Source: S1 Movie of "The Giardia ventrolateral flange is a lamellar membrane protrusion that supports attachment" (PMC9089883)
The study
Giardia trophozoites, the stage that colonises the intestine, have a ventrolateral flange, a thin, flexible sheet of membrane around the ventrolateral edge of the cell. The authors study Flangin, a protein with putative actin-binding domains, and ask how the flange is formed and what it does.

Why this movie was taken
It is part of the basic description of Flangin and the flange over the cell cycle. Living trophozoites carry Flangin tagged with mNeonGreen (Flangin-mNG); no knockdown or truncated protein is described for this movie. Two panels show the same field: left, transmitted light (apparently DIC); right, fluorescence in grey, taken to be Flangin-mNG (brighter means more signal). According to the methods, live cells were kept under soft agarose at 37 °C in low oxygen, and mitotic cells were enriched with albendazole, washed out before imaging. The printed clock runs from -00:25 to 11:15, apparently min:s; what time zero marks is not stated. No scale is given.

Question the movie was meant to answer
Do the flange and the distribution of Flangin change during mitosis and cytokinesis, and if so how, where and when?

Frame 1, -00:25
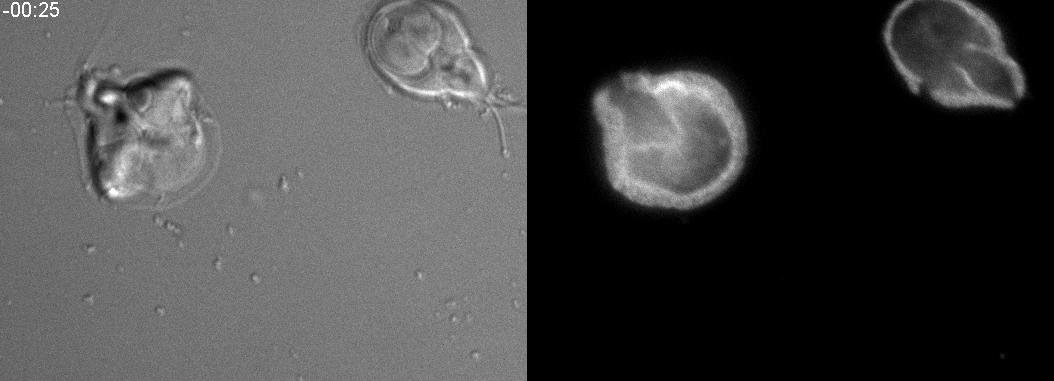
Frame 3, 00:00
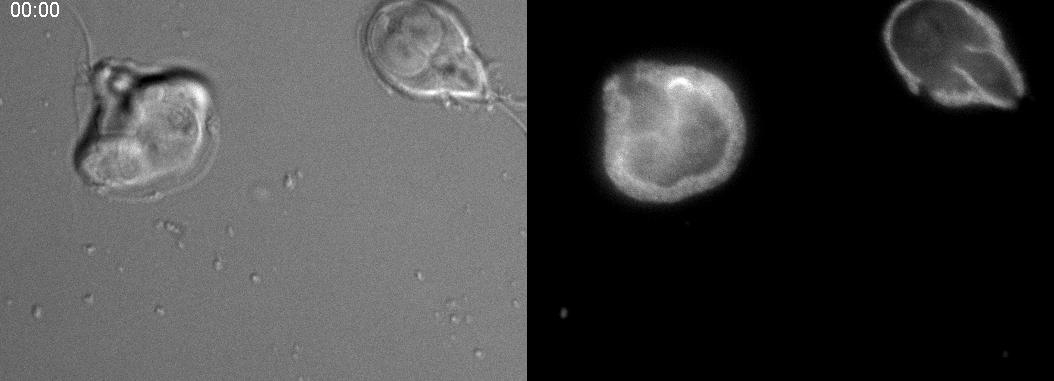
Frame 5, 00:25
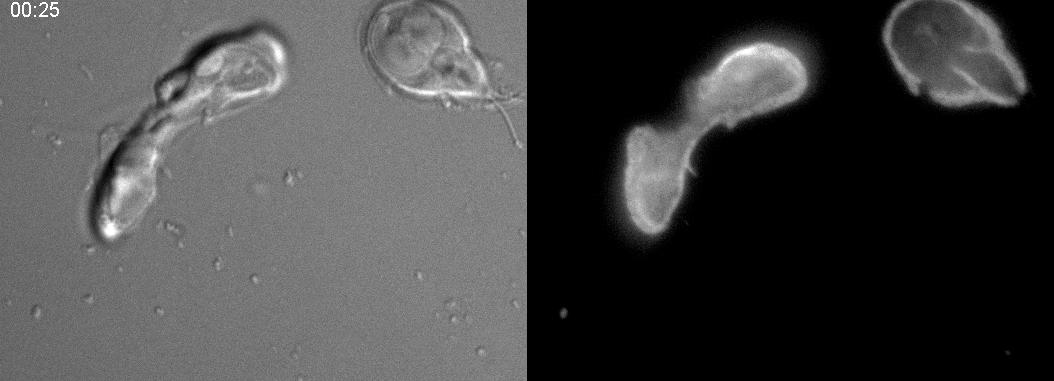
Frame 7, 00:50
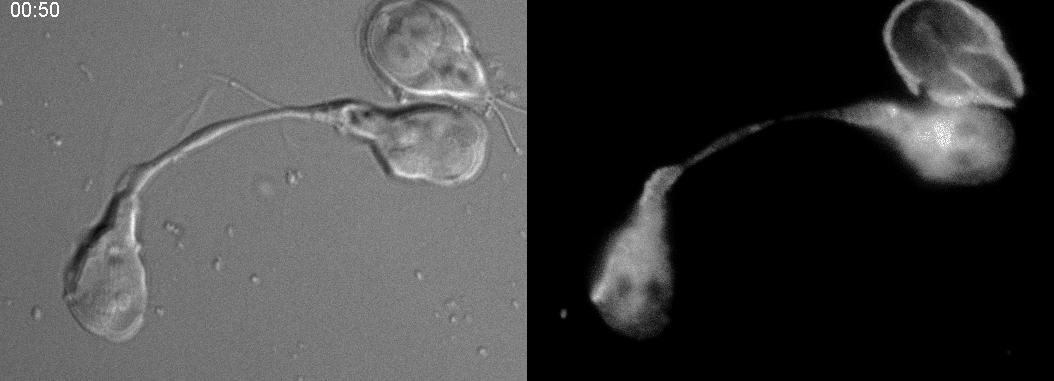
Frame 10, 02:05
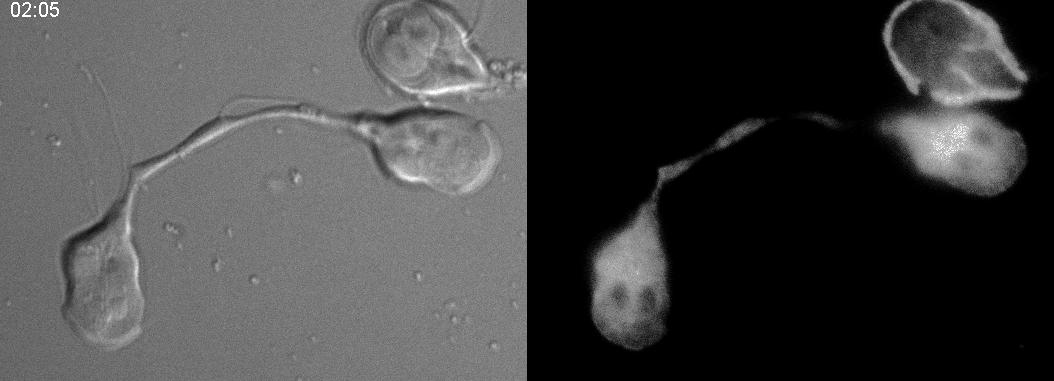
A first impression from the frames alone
Flangin changes from a margin protein to a nucleus-excluding body signal within about 50 s, so protein release may be separate from flange unfolding. Seen: Flangin is a broad marginal band at 00:00, a narrower margin at 00:25, and a body-filling signal by 00:50, with two dark nuclei in the lower daughter. The neighbour keeps its crisp rim in the same frames, so general focus or bleaching does not explain the change. Inference: if the flange only unfolded into the surface and took Flangin with it, the signal should look surface-bound. Sharp nuclear shadows suggest that much Flangin is soluble or in the cytoplasm. That would need fast release from membrane or actin, perhaps regulated at division. Alternatively, a cytoplasmic pool was always present and the bright band hid it.

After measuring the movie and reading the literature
Flange protein moves into cytoplasm at division
In one filmed division of this parasite, a protein that marks its flexible skirt left the edge within about 50 seconds and the daughter cells then glowed throughout except at their nuclei, as the authors themselves report.

Giardia trophozoites carry a thin skirt, the ventrolateral flange, marked by Flangin. The first reader saw Flangin move from cell margin to cell body, sparing the nuclei, within about 50 s of division, and inferred a release separate from flange unfolding. The test that would decide this, mobility or membrane association in daughters, is missing from the movie and from the passages of the paper I read.

The pattern change is real in the one division filmed. A bright edge ridge covered 70% of the outline at 00:00, 59% at 00:25 and 31% at 00:50, while the neighbour kept 82-89%. Just after division all four nuclei, two per daughter, appear as dark spots. Duplicate frames mean the step rests on three images.

The movie has a processing fault invisible to the first reader: fluorescence is histogram-matched to frame 1. Total intensity varies by under 0.7% up to frame 26, while noise in the neighbour rises more than fourfold. Bleaching is hidden and brightness cannot be compared between frames. Rank order within a frame survives: dividing-cell pixels brighter than the neighbour's rim fall from 0.56 to 0.27.

Using the still neighbour as a ruler, the evidence for a large transfer is weak. A body region read 133 before division, then 124-133 in the lower daughter and 152-162 in the upper; total light fell by about a fifth. Before division the outer band held only 43% of the light. Much of the body signal may therefore have been there already, though out-of-focus flange may inflate it.

Nuclear shadows and dim stretches in a third to half of the tether, which DIC shows as a continuous tube, argue against a uniform surface coat; brighter tether patches keep a minor membrane share possible. Cytoplasm is the simplest reading, but internal membranes are not excluded. Interphase FRAP, a mostly immobile flange with a small fast part, fits a stable pool beside a mobile one. Regulated release is untested.

The paper already reports it: Flangin re-localised from flange to cytoplasm at the onset of cytokinesis, citing this movie and showing this same cell in Fig 1D, with shadows visible. Two fixed cells in Fig 1F agree. The discussion adds the membrane reservoir. None of three other movies opened shows full-length Flangin in a division.

Conclusion: confirmed in one division and already reported. What is left is how much Flangin was in the body beforehand, which this display cannot settle.

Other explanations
(1) Pre-existing body pool unmasked as the rim goes, accounting for most of the daughters' signal: for, body box 133 before versus 124-133 (lower), and only 43% of light in the 20 px outer band at 00:00; against, upper daughter rises 15-20%, and out-of-focus flange may inflate the early body. About 40%; overlaps with the best explanation.
(2) Flangin stays on plasma membrane that unfolds into the surface: nuclear shadows and dim tether stretches argue against it as the main pool; patchy bright tether stretches and the residual edge spot leave room for a minor part. About 10%.
(3) Flangin on internal membranes after resorption: also excludes nuclei, unresolved in widefield. About 10-15%.
(4) Focus or orientation change: real at 00:25 (halo) and may add to rim blur; neighbour and nuclei are sharp at 00:50. Under 5% as full cause.
(5) Display processing: histogram matching is real but keeps the rank order of pixels, so it cannot move a rim to the centre. Under 2% as full cause.

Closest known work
PMC9089883 (opened; the source): same cell, same conclusion. Left as new: only the measurements, the remark on nuclear exclusion, and the display caveat. PMC8552679 (opened, passages): calls the flange a membrane reservoir and names other flange-reaching actin interactors; no Flangin release at division in those passages. PMC8011197 (opened, passages): GlPLK acts in cytokinesis; no link to the flange in those passages. PMC3639266 (abstract only, not opened): a curvature-sensing BAR protein released from liposomes, a loose analogy.

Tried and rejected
Absolute and summed grey levels: rejected, forced constant by histogram matching. Whole-mask distance profiles: mix flange, body and tails. Neighbour calibration: used to 02:05 at most, with DIC shift about 1 px or less; the neighbour shifts 2-5 px later, and values above its rim are extrapolated. Pre-division nuclear shadows: the detector finds dark disc-like areas there, so absence of shadows before division was not established. The frame 5 body box in a check fell outside the cell (value 6) and is discarded. Ridge test: counts some non-flange edges, hence a 0.24-0.39 residue in daughters. S6 rim/interior ratio fell 2.7 to about 1.05 while a rim stayed visible, so that ratio does not track flange presence; S6 intensities are probably corrected too (whole-panel sum constant to 0.5%). Searches gave no other report of Flangin at division; the cited 2017 cytokinesis paper did not come up.

